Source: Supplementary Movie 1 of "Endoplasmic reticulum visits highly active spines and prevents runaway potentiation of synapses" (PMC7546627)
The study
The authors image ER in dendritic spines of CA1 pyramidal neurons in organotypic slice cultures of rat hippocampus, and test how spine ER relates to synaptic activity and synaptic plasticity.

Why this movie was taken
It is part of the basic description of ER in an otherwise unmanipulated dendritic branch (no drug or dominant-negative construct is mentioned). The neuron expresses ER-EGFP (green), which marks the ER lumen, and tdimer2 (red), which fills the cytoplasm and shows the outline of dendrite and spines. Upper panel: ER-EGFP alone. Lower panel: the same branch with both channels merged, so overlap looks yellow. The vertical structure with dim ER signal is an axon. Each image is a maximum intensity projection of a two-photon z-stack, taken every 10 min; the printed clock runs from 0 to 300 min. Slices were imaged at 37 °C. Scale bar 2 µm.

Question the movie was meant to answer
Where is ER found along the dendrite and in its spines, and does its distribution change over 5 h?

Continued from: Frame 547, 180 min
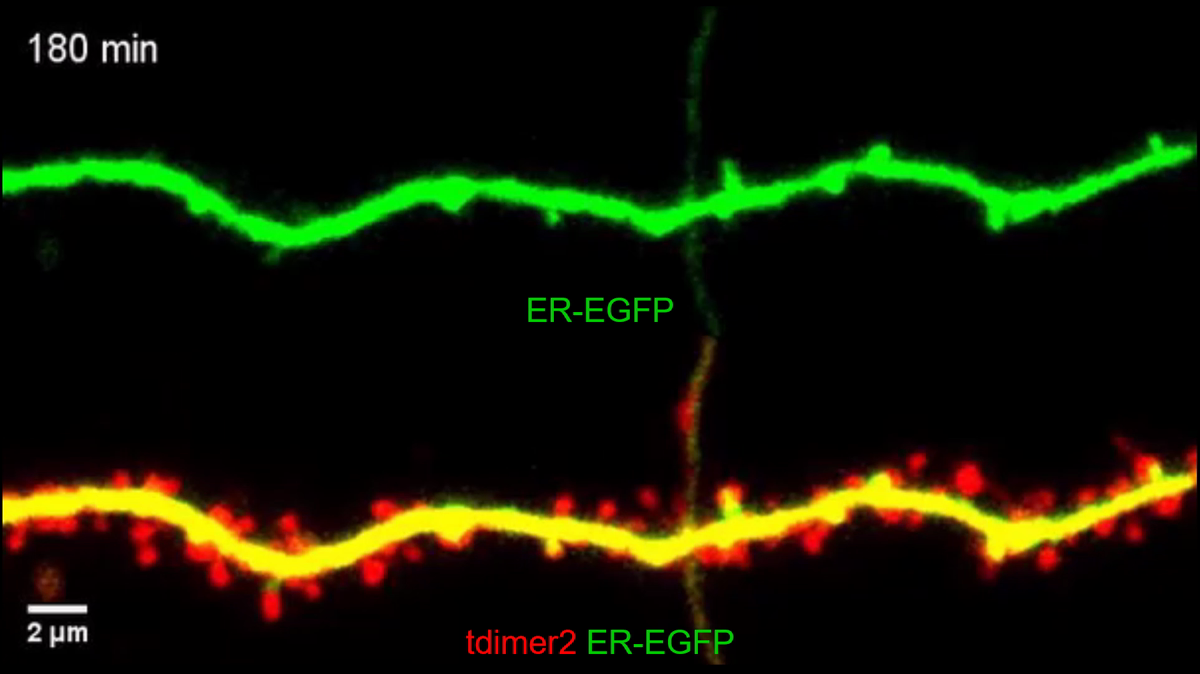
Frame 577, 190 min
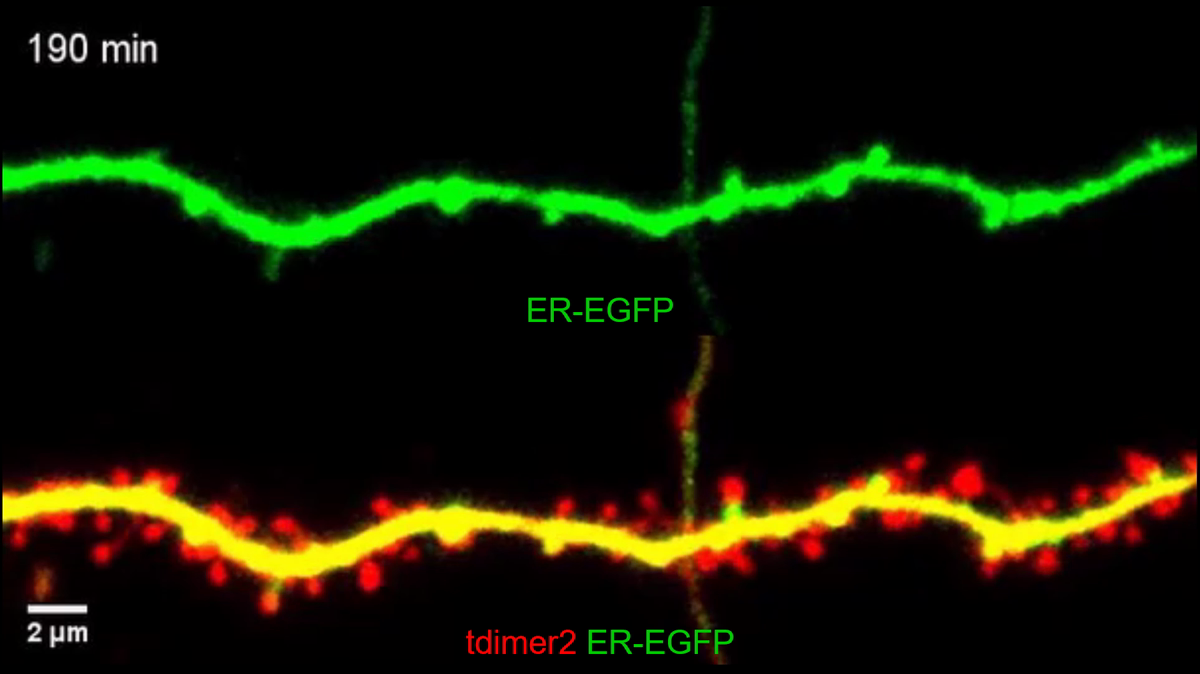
The ER advances into one spine while it retreats from another, so exchange continues without a branch-wide shift. At the first bend, the stub that entered a spine's neck by 180 min now extends about 0.6 µm farther, and ER-EGFP overlaps tdimer2 in the head. This shows entry in two steps, neck then head, as expected if a tubule is progressively pulled or grows along spine actin.

Just past the axon, ER has again dropped from the tdimer2-filled head to a basal stub, another round of this spine's cycle. ER in the far-end spine also shortens, and the faint process beside it is no longer distinct, consistent with a brief filopodium. The spine between the second bend and the axon keeps its ER.

On the approach to the first bend, an ER-free spine head appears to have swung about 1.5 µm on a long, thin neck, probably through actin remodelling. Spines can thus move substantially without detectable ER. The short, bright protrusions remain filled.

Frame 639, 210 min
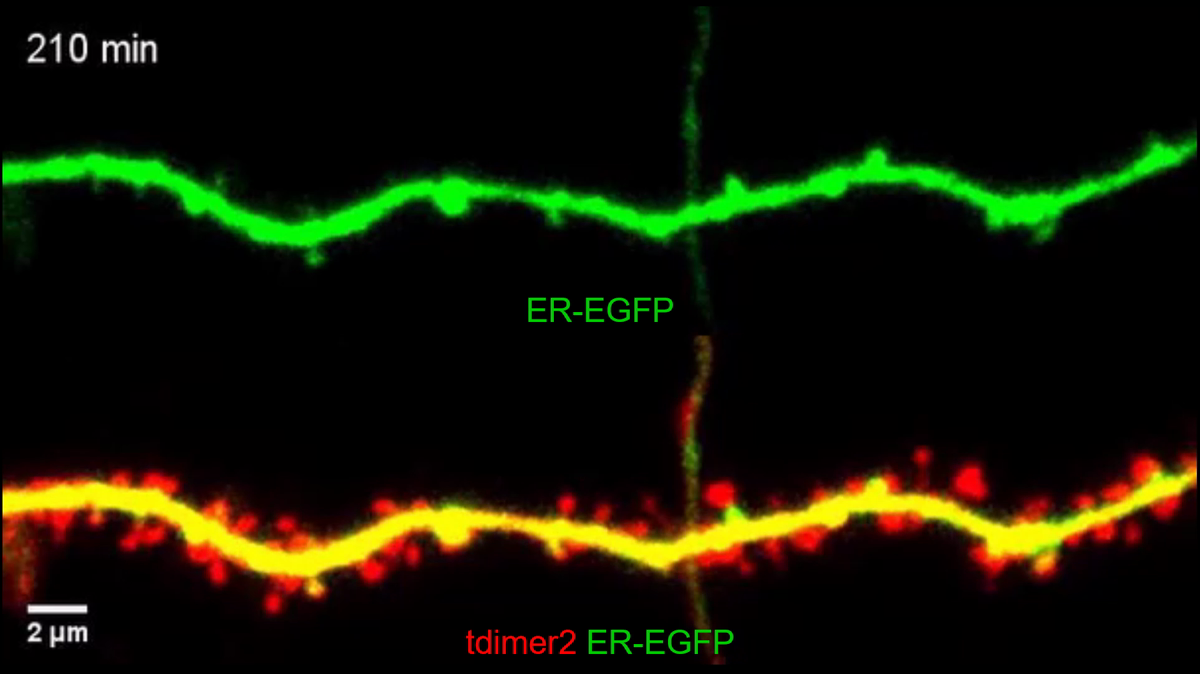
The ER first withdraws from several spines by 200 min, then enters a largely different set by 210 min. At the first bend, the spine whose head it had just reached loses its ER by 200 min but keeps its tdimer2-filled head, so that head visit was brief. By 210 min ER fills a neighbouring spine about 1.5 µm away. Tubules are therefore probably captured or released at each spine separately, even within so short a stretch.

By 210 min ER also enters a spine just beyond the last bend and several on the approach to the first. It leaves the spine between the second bend and the axon and then returns, another revisit. At the far end, the spine that had held ER since 60 min loses its distinct strand by 200 min, ending a visit of more than 2 h. Just past the axon only the basal stub persists while the head shifts sideways. The short, bright protrusions stay filled.

The ER-free spine that had swung outward draws its head back by 200 min, probably through actin remodelling. The isolated patch, undetected at 200 min, reappears as an elongated band whose near end lies beside the shaft; so large a change in 10 min favours a moving neighbouring process over a spine of this branch.

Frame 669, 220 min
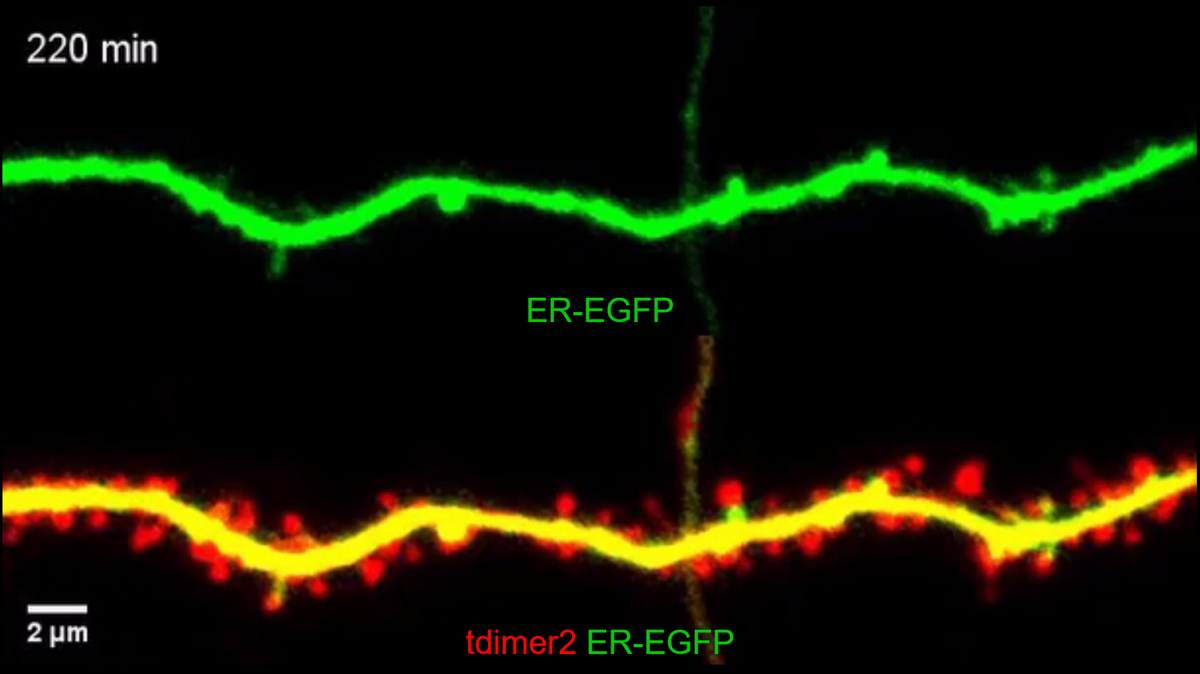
The ER switches between two neighbouring spines at the first bend: it leaves the one it filled at 210 min and sends a strand about 1 µm long to the head of the other, about 1.5 µm away. This second spine is probably the one occupied at 190 min and emptied by 200 min, so it is being revisited. Both tdimer2 heads remain. The exchange could mean neighbours draw on the same stretch of shaft ER, but separate capture and release explains it equally well.

Beyond the last bend, one spine keeps its strand and ER enters a spine facing it. This is not the facing spine occupied at 120 min but another, more than 1 µm nearer the bend, so different spines on this short stretch take turns. ER leaves the spine between the second bend and the axon, and several small stubs on the approach to the first bend are lost.

At the last bend, a thin tdimer2 process has lengthened without detectable ER, probably a filopodium. The stub just past the axon and the short, bright protrusions persist, while the isolated patch is no longer detectable.

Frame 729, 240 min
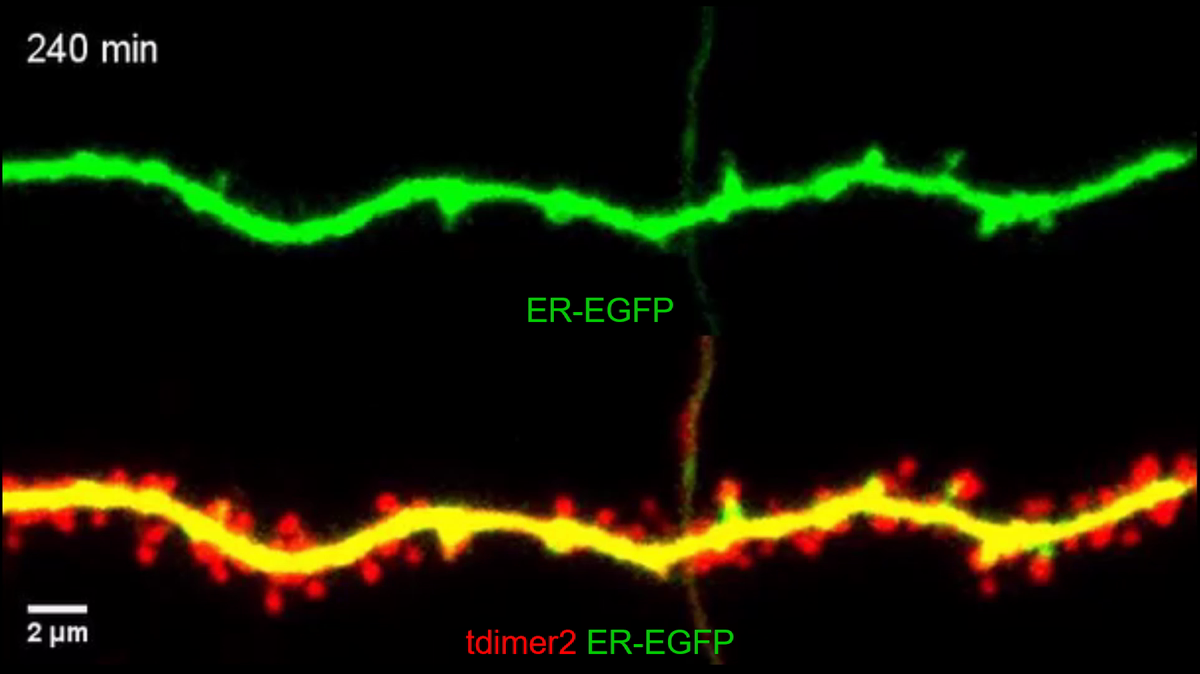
The ER now returns to the large spine, whose head had lacked detectable ER for most of the recording. By 230 min a strand runs from the shaft up to the head and overlaps tdimer2 at its edge, and it is still there at 240 min. Large size therefore does not exclude ER, and this spine can recruit it repeatedly.

Elsewhere, visits end. The long strand at the first bend is gone by 230 min, although its tdimer2 head remains. Of the two facing spines beyond the last bend, one loses its ER by 230 min, while in the other ER lengthens and then shortens to a stub. Just past the axon, the retained stub extends back toward the head by 240 min, another round of its cycle, and ER enters a spine on the approach to the first bend.

The thin process at the last bend now ends in a rounded, ER-free tdimer2 head, so my filopodium reading at 220 min is less certain; it may be a thin-necked spine.

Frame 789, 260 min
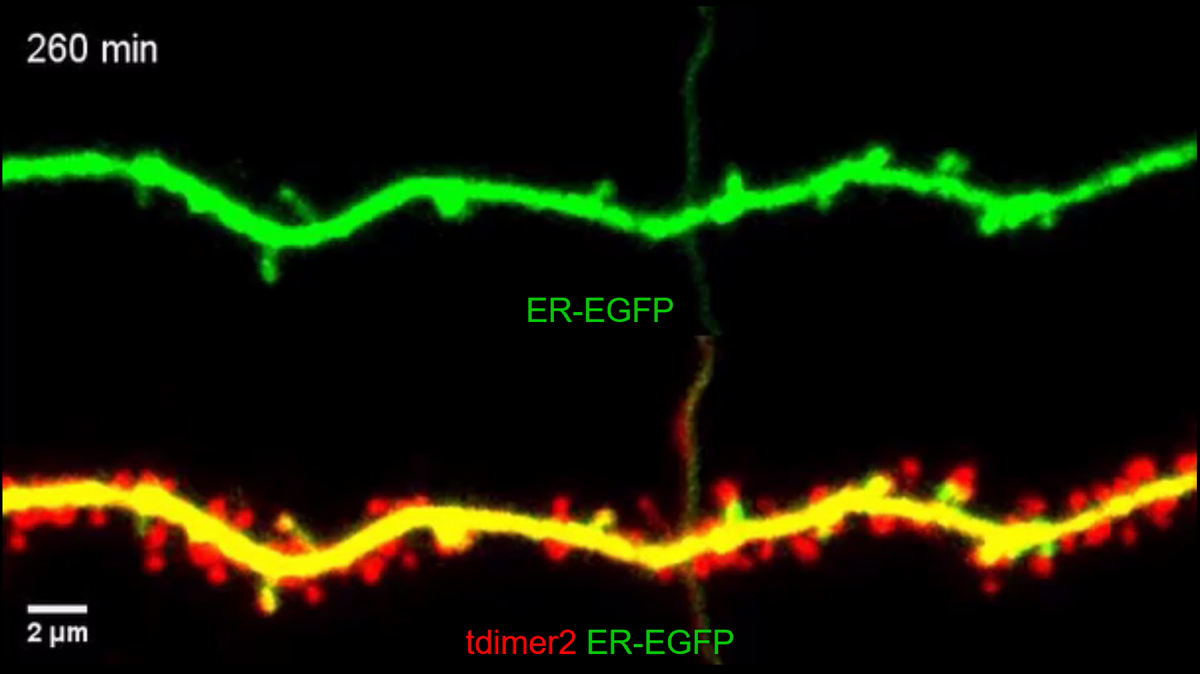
The ER now enters two spines on opposite sides of the first bend, both empty of ER at 250 min. By 260 min each holds a strand about 1.5 µm long that reaches its tdimer2-filled head, one straight and one oblique. Because both are supplied at once, one spine's visit need not come at a close neighbour's expense, which weakens the idea of an exchange suggested at 220 min. Probably actin-based pulling or tubule growth acts separately in each spine; a shared local trigger is possible, but activity is not measured here.

On the approach to this bend, ER reaches one spine head at 250 min but is only a faint stub by 260 min, while the ER seen at 240 min in a spine opposite has gone. ER also reappears by 260 min in a spine between the second bend and the axon. The large spine keeps its strand for at least 30 min, and the spine just past the last bend has held a strand or stub since 210 min, both longer than most visits.

At the last bend, an ER-bearing spur pushes sideways at 250 min and is gone by 260 min, as at 70 min, so this protrusion can send out brief ER-carrying processes repeatedly. The short, bright protrusions stay filled, and the thin-necked head there remains ER-free.

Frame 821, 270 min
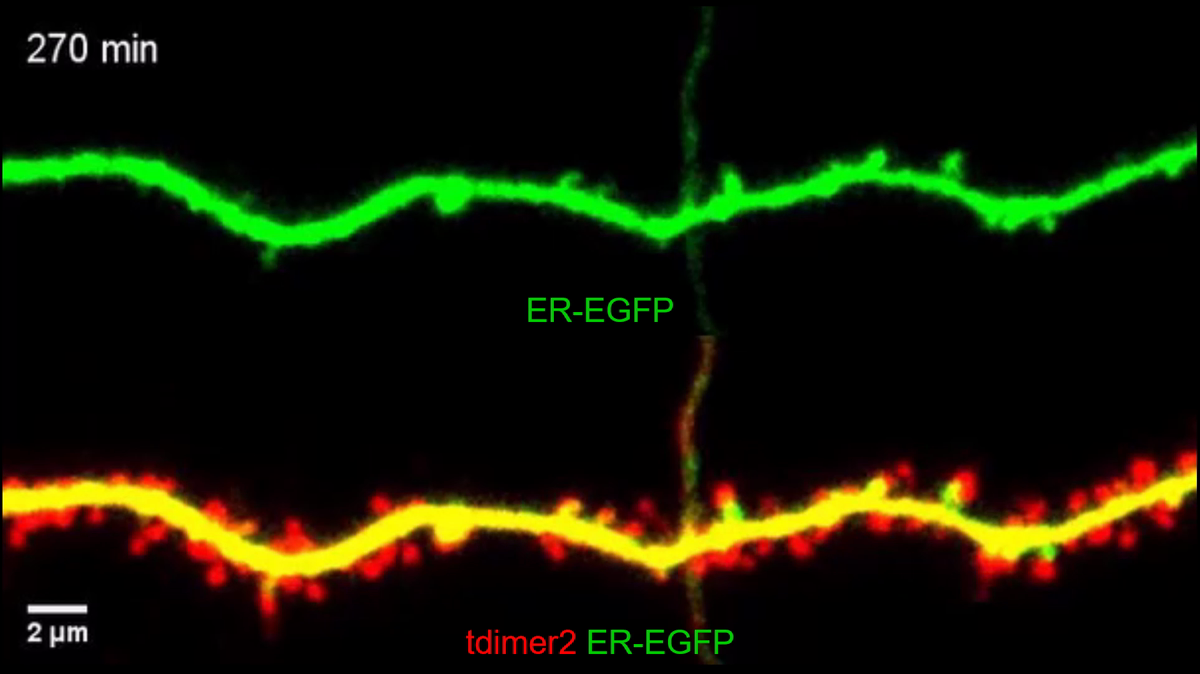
The ER pulls back at most of the sites it had recently entered, and both visits at the first bend end together. The straight strand shrinks to a basal stub while its tdimer2-filled spine remains and draws out into a thin tip. The oblique strand is gone too, but its tdimer2 head is still there, displaced by only about 0.3 µm, so both withdrawals left the spines in place. Near-simultaneous entry and exit on opposite sides makes a shared local influence somewhat more plausible, but two events could coincide by chance.

Between the second bend and the axon, ER largely leaves one spine and enters a neighbour about 1 µm away, with both heads still present. ER also leaves a spine between the axon and the last bend.

The bright protrusion at the last bend has partly emptied, exposing tdimer2 without overlapping ER, so long occupancy is not necessarily permanent. The second-bend protrusion stays filled, and the large spine's strand has now lasted at least 40 min, suggesting more stable anchoring there.

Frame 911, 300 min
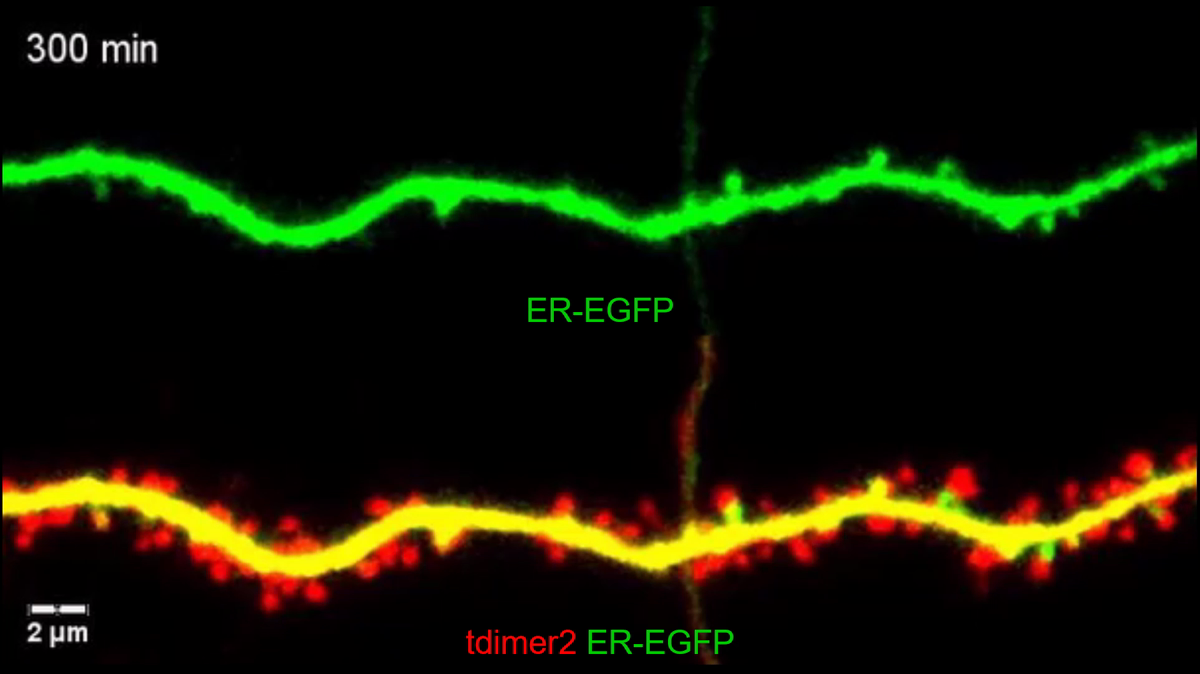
The ER in the large spine is anchored near its base but still mobile at its tip. Its strand lies beside the head at 280 min, pushes into the head by 290 min, where ER-EGFP overlaps tdimer2, then drops back to the neck by 300 min. This visit has lasted about 70 min, so the earlier idea of stable anchoring fits the neck better than the head. The spine just past the last bend behaves alike: ER has stayed in its neck since 210 min, about 90 min, while the tip has advanced and retreated.

Most other visits are shorter. At the far end, a strand reaches into a spine by 280 min, fills its head at 290 min and thins by 300 min. Between the second bend and the axon, ER extends into protrusions on both sides at 280 min, remains only on one at 290 min, and then clears. New ER enters a spine near the branch start by 300 min, while the first-bend stub is gone.

The second-bend protrusion and the spine just past the axon still hold ER. Over 5 h, a continuous shaft network has therefore supplied many brief, probably actin-guided visits and a few persistent ones.

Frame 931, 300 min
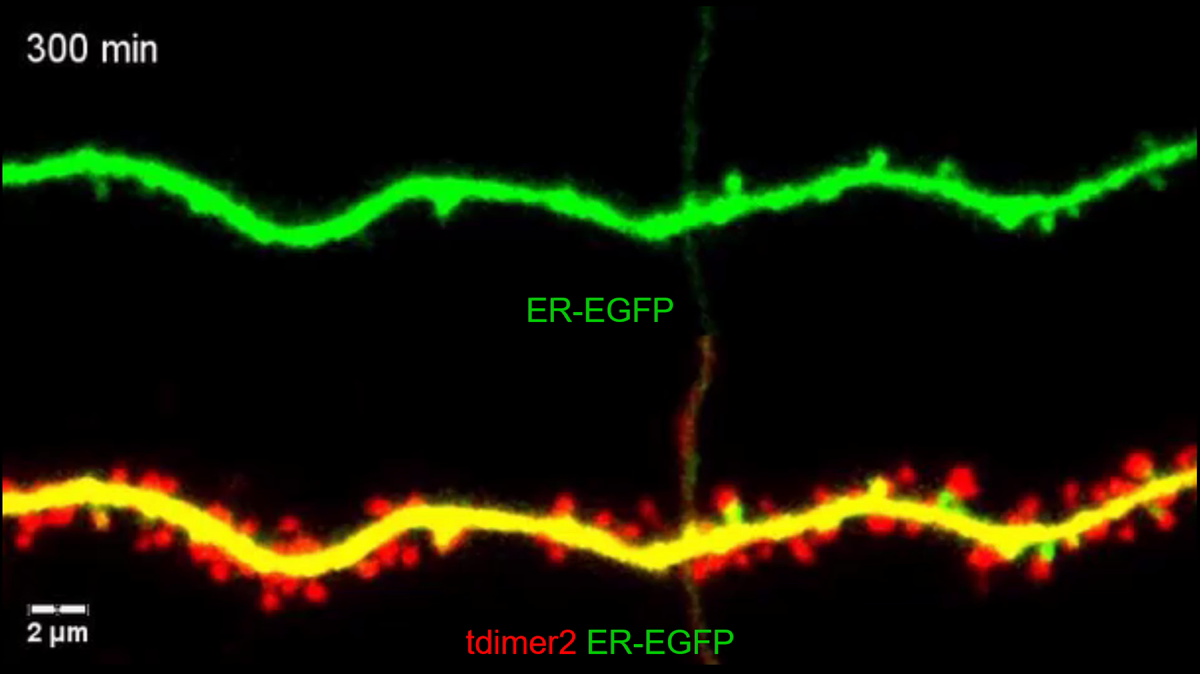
The ER and spines show no change here: the clock still reads 300 min and both markers have the same distribution, so this is the last time point held on screen. It adds no evidence that any ER visit has lasted longer or become more stable.

The branch therefore ends with its shaft ER continuous, ER still in the second-bend protrusion and in the spine just past the axon, and most tdimer2-filled heads without detectable ER. Because images were taken every 10 min, the ER could have left and re-entered an apparently persistent spine between time points, and visits shorter than that could be missed. The turnover seen over 5 h is thus probably a minimum estimate. The movie shows that spine ER is mobile and selective, but not whether synaptic activity decides which spines receive it.

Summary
This CA1 dendrite keeps a continuous ER in its shaft and sends short extensions into a small, changing subset of spines. From 10 to 20 min ER entered some spines and left others while their tdimer2-filled heads remained, so ER moved without the spines forming or disappearing. Exchange continued for 5 h: occupancy dipped around 60 and 200 min, rose around 140 and 260 min, and several spines were revisited. Most visits lasted 10 to 30 min. One long-necked first-bend spine was visited at 10 to 50, 150, 180 to 190, 220 and 260 to 270 min. The spine just past the axon gained a stub by 20 min, and ER later alternated between stub and head. The large spine had a strand from 0 to 110 min, none from 120 to 220 min, and one again from 230 to 300 min. Protrusions at the second bend and between the axon and the last bend stayed filled throughout. Stepwise entry probably reflects tubules pulled along actin by myosin V. Neither is visible here, but a companion movie of this study shows no ER visits over 100 min in a neuron with dominant-negative myosin V, while one ER-filled protrusion persists.

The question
ER fills the whole shaft at every time point and is sparse in the axon. Most spine heads lack detectable ER, including many large ones; a minority contain a strand, stub or filled protrusion (0 min). Over 5 h the shaft ER persists while the set of occupied spines changes (compare 0, 70, 180, 240 and 300 min). A few sites hold ER for hours, such as the second-bend protrusion. The movie answers clearly that distribution is selective and changes, but only partly how much: it shows one branch, projections can hide ER above or below the shaft, and 10 min sampling misses shorter visits. It does not show what selects spines; in cultured hippocampal neurons, blocking NMDA receptors reduces ER growth in spines (PMC4237958).

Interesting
1. The spine just past the axon repeatedly lost ER from its head but kept a basal stub (100 to 120, 150 to 170 and 190 to 240 min), its tip moving by about 0.5 µm. ER may be anchored at the neck while its tip is pulled intermittently. The cycling is fairly certain, the anchor a guess. Image every few seconds, label synaptopodin, and inhibit myosin V acutely to see whether the stub stays.

2. Two spines on opposite sides of the first bend gained ER together at 260 min and largely lost it by 270 min. A local dendritic signal could coordinate them, but with one event chance is equally plausible. Test for excess coincidence across many branches, with calcium imaging and two-spine glutamate uncaging.

3. Brief sideways processes at the last bend carried ER at 70 and 250 min, whereas processes at 130 and 180 min showed none. Outgrowth may not require ER, though ER might affect survival. Confidence is moderate for the first, low for the second, because weak signal in thin processes could be missed. Follow many filopodia with a brighter ER membrane marker and an actin label.

